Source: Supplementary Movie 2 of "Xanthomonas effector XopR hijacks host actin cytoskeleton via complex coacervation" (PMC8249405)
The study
The authors ask how XopR, a protein that the plant pathogen Xanthomonas campestris pv. campestris injects into host cells, affects the actin cytoskeleton of Arabidopsis. XopR has a long intrinsically disordered region. They combine infected plants with purified proteins, including formins, plant membrane proteins that start actin filaments.

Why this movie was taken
It is a cell-free test on an artificial supported lipid bilayer, a flat stand-in for the plasma membrane. Purified Arabidopsis formin fragment AtFH1-FH1C (5 µM, 10% labelled with Alexa647) and XopR (5 µM, 10% labelled with Alexa488) are present together. Confocal time-lapse; 29 frames over 140 s, so about 5 s apart. The printed clock runs from 00.00 to 02.20 and, although marked "s", appears to read minutes.seconds. Scale bar (red) 5 µm. One panel, shown in yellow on black; the paper does not say which colour stands for which protein, and yellow may be an overlay of the two channels. The salt concentration for the movie is not stated; the related still figure used 50 mM NaCl.

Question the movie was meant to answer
How are the two proteins arranged on the bilayer, and does this arrangement change over time?

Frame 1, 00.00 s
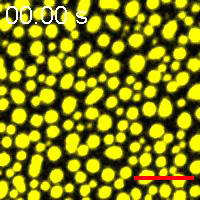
The formin and XopR have already gathered into dense patches on the bilayer, leaving depleted membrane between them. In plants, AtFH1 spans the plasma membrane; its FH1 domain recruits profilin-actin and its FH2 domain nucleates filaments. Unlike most animal and fungal formins, AtFH1 does not keep riding the growing end but detaches soon after nucleation (PMC11194305). The FH1C fragment keeps this actin-assembly part but lacks the membrane-spanning region. XopR, which Xanthomonas injects into host cells, has a long disordered region that could make many weak contacts at once, and in other systems such multivalency lets proteins condense on membranes. No actin is listed here, so the test is of how effector and formin organise each other, not of filament growth.

Most patches are compact and round, about 0.5 to 1.5 µm across, as expected if tension at their edge minimises the boundary, so they are probably liquid-like condensates. Elongated and peanut-shaped patches, and neighbours in contact, could be fusions still relaxing, or patches stuck or pinned to the bilayer; one frame cannot tell these apart. If the single signal is an overlay of both labels, the two proteins share the same condensates, but saturation hides their proportions. The coming frames will test fluidity: touching patches should merge and round up, and large ones should grow as small ones vanish.

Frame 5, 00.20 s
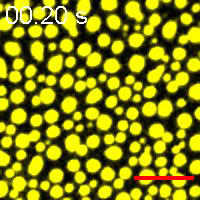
The formin-XopR patches behave as viscous liquids: they fuse on contact and edge tension then pulls the product toward a circle. Several large condensates take in a small neighbour through the same sequence of contact, neck and teardrop or oval within about 10 to 20 s, and two small ones become a single round condensate. This settles part of the earlier question, since many elongated patches shorten and one peanut-shaped patch becomes nearly round, so these were relaxing rather than rigid. Taking seconds to tens of seconds at about 1 µm suggests high internal viscosity, drag from the bilayer, or both, probably because weak multivalent bonds must break and re-form for material to flow.

Contact alone does not guarantee fusion: some touching pairs keep their waist throughout, perhaps because a thin depleted gap below the optical resolution separates them or because their joining is slow. Condensate centres barely drift, so mergers are mostly between close neighbours. The small condensates that are lost join others, while isolated tiny ones persist, so coarsening so far looks driven by coalescence, without clear Ostwald ripening.

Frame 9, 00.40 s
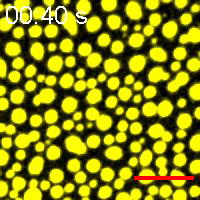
The formin-XopR condensates keep coarsening by fusion, and one merger can set up the next. An elongated condensate left over from an earlier merger pulls in its tip; as it rounds, its side reaches a small neighbour and a neck forms between them. Edge tension thus drives flow within a condensate and can also bring new partners into contact.

Merging speed partly follows size, as expected for viscous droplets. Two small joined condensates become one compact body within about 10 s, whereas a large condensate with a sizeable neighbour loses its waist but is still oblong after 20 s. Size is not the whole story: one lasting pair has broadened its neck, supporting slow joining, but other pairs of similar size keep a clear waist. These may still be separated by a thin depleted gap, or be held by local drag or pinning on the bilayer.

One condensate at the edge of the view breaks the pattern: it widens from about 1.0 to 1.5 µm within 10 s, by 00.30, with no visible neighbour lost. It may have fused with a partner outside the view, or taken in a droplet from above.

Several isolated tiny condensates persist, so coalescence still explains most of the coarsening.

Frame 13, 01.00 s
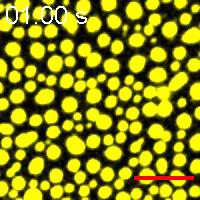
A body about 1.2 µm across appears within a single 5 s step, at the end of the interval, over previously depleted membrane between several formin-XopR condensates. None of these moves or shrinks to supply it, and growth from dispersed protein would probably pass through smaller sizes. More likely a droplet that formed in solution has come down close to the bilayer. Whether it has joined the layer is still open: its outline is slightly soft, so it could lie just above the others, and its apparent contacts with them are not yet proof of fusion.

Elsewhere fusion continues as before. A peanut-shaped condensate loses its waist and becomes capsule-shaped, and two small condensates join into an oval. One condensate draws its tiny neighbour into a teardrop, so tiny condensates are also lost by coalescence. Several long-touching pairs keep a waist, but in at least three of them it broadens, by about 0.2 µm over the 20 s. Slow joining is therefore likelier than complete pinning for these, although blur at a bright edge can also bridge a thin gap.

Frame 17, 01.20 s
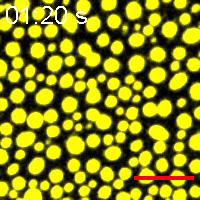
The droplet that appeared among the crowded condensates at 01.00 did not join the membrane layer. It is gone by 01.05, and its neighbours have neither grown nor changed outline, so it was probably a droplet in solution passing just above the bilayer. A different event occurs at 01.20: one round condensate widens in a single step from about 1.1 to 1.45 µm, without any neighbour being lost, and now touches the condensate on each side, making a row of three. A droplet could have fused with it from above or merely overlie it; whether the extra size lasts will decide.

On the bilayer, edge tension keeps reshaping fused condensates: a large condensate and its small partner lose their notch to form an oval within about 15 s, and a teardrop and a small peanut also shorten. Long-touching pairs progress unequally. One near-equal pair broadens its waist from about 0.45 to 0.65 µm, and an unequal pair broadens slightly, while another near-equal pair of almost the same size stays as it was. Size alone therefore does not set how fast a contact becomes a single body.

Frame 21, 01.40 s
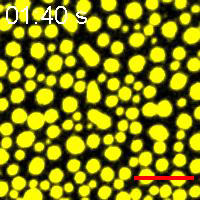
Joined formin-XopR condensates complete their conversion into single bodies: three waisted pairs lose their necks almost together, within about 10 to 20 s. Their contacts are older, however, and had been broadening for tens of seconds, so this is the last stage of slow mergers. Two near-equal pairs become capsules and an unequal pair becomes a bullet shape. A similar-sized pair can therefore sit in contact and still fuse, which argues against permanent pinning as the general cause of lasting waists. The concave neck is where edge tension drives flow most strongly, so it fills first; rounding of the convex product is weaker and probably slower, since all three remain elongated. Older fusion products continue to shorten toward circles.

One similar-sized pair and the row of three still keep waists, so a thin depleted gap or local drag remains possible for them. The isolated tiny condensates persist, still without clear Ostwald ripening.

The condensate that widened at 01.20, the middle one of the row, keeps its size, about 1.5 µm across after 20 s. It stays where the passing droplet of 01.05 did not, which favours a droplet from solution that fused with it or settled firmly on it, though the arrival was not seen.

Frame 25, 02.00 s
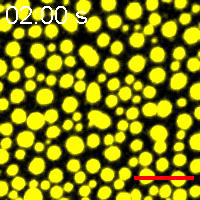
The formin-XopR condensates again turn one merger into the next: as an elongated fusion product rounds up, its flanks bulge sideways and can reach a neighbour. The large oval already touching a smaller condensate now begins to join it: over the 20 s the waist between them broadens from about 0.5 to 0.7 µm, while the oval shortens along its old axis. One of the capsules formed around 01.40 also shortens and widens until, by 02.00, a tiny condensate at its flank has become a spur on its side. That tiny condensate was lost by coalescence, not by dissolving, and other isolated tiny ones persist, so Ostwald ripening remains undetected.

The other capsule and the bullet shape become shorter and plumper but are still elongated after 20 s, supporting the view that necks fill faster than convex shapes round. One similar-sized pair and the row of three keep their waists, so slow joining, a thin gap or local drag still cannot be separated there.

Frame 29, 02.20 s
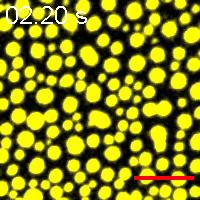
The formin-XopR condensates end the movie still flowing and fusing, at very different rates. The pair that had begun to join before 02.00 fills its waist from about 0.7 to 0.9 µm and becomes club-shaped. The spur sinks into its host, leaving a blunt corner, and the capsule and bullet shape round further without becoming circular.

The long-touching, similar-sized pair stays dumbbell-shaped. Its waist broadens only slightly, to about 0.75 µm between lobes of 1.1 and 1.25 µm, with no sudden opening. At this width, blur alone could bridge two bodies that merely touch, so either very slow joining or a thin protein-poor gap fits. The row of three also keeps its waists, as do several smaller contacts, including a small condensate resting against a much larger one. Contact is therefore common, and local drag or a persisting gap may hold some of it unresolved.

The isolated tiny condensates have lasted, so over 140 s coarsening comes mainly from coalescence. The proteins thus form a viscous, liquid-like layer of condensates whose pattern slowly coarsens, but this single saturated signal cannot show how formin and XopR are mixed inside each one.

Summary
Formin AtFH1-FH1C and XopR form a layer of dense, liquid-like condensates on the bilayer, already present at 00.00. XopR's disordered region probably supplies many weak contacts, which would let the material hold together and still flow. Edge tension drives most of the change. Touching condensates broaden their waist, which takes from about 10 s when a partner is small to about a minute for larger pairs, and the convex product then rounds over tens of seconds. By 00.40 many early elongated condensates had rounded, and their bulging sides reached new neighbours. Around 01.20 to 01.40 three waisted pairs became single bodies. By 02.20 another pair had merged into a club shape, while a similar-sized pair in contact since about 00.30 was still dumbbell-shaped. Over 140 s the condensates became about a fifth fewer, and the median diameter rose from about 0.97 to 1.07 µm, with little change in the area covered. Centres barely moved, so fusion stayed local. Isolated tiny condensates persisted, so coarsening came mainly from coalescence. Without actin in the listed mix, the movie shows how the proteins assemble, not whether they build filaments.

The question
Partly answered. The arrangement on the bilayer is clear: the labelled protein occupies separate, mostly round condensates with depleted membrane between them (00.00). It clearly changes with time, because condensates fuse and relax into fewer, larger bodies. Comparing 00.00 with 00.40, 01.20 with 01.40, and 01.40 with 02.20 shows this best. How the two proteins are arranged relative to each other is not resolved. If the signal is an overlay, they share condensates, but saturation hides their ratio and any internal layering. The study's movie of XopR alone (10 µM, no formin listed) shows droplets that form, settle and fuse, so XopR can condense without formin. That movie has no bilayer listed and twice the XopR, and formin alone is not shown, so what formin adds, and whether XopR alters formin, stay open.

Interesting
Contact and merging are separate steps. Two near-equal pairs of almost the same size touched from about 00.30 to 00.50; one had lost its waist by about 01.35, the other still had it at 02.20. The pair that became a club kept a waist of about 0.5 µm for some 35 s before it widened. Viscosity and size alone do not explain this. A thin protein-poor gap or local drag could, but blur hides such a gap. I am confident that the rates differ, less so of the cause. Super-resolution imaging of contacts across several salt concentrations would test it.

One condensate widened in a single step at 01.20 from about 1.1 to 1.45 µm, stayed wide to 02.20, and touched two neighbours without merging. It probably received a droplet from solution, perhaps piled above the membrane plane. The XopR-alone movie shows droplets landing on a surface and fusing there, and the body seen only at 01.00 was probably a droplet passing. Another condensate, at the edge of the view, widened as abruptly by 00.30, but a partner outside the view could explain it. Confidence is moderate. Fast z-stacks, or washing out free protein, would test this.

Isolated tiny condensates survived 140 s near large ones without shrinking. Slow exchange with the dilute phase, or pinning to the bilayer, could suppress Ostwald ripening; the movie may also be too short. I am fairly sure they persist, but unsure why. FRAP of whole condensates for each label, longer movies, and bilayers of different fluidity would help separate these.

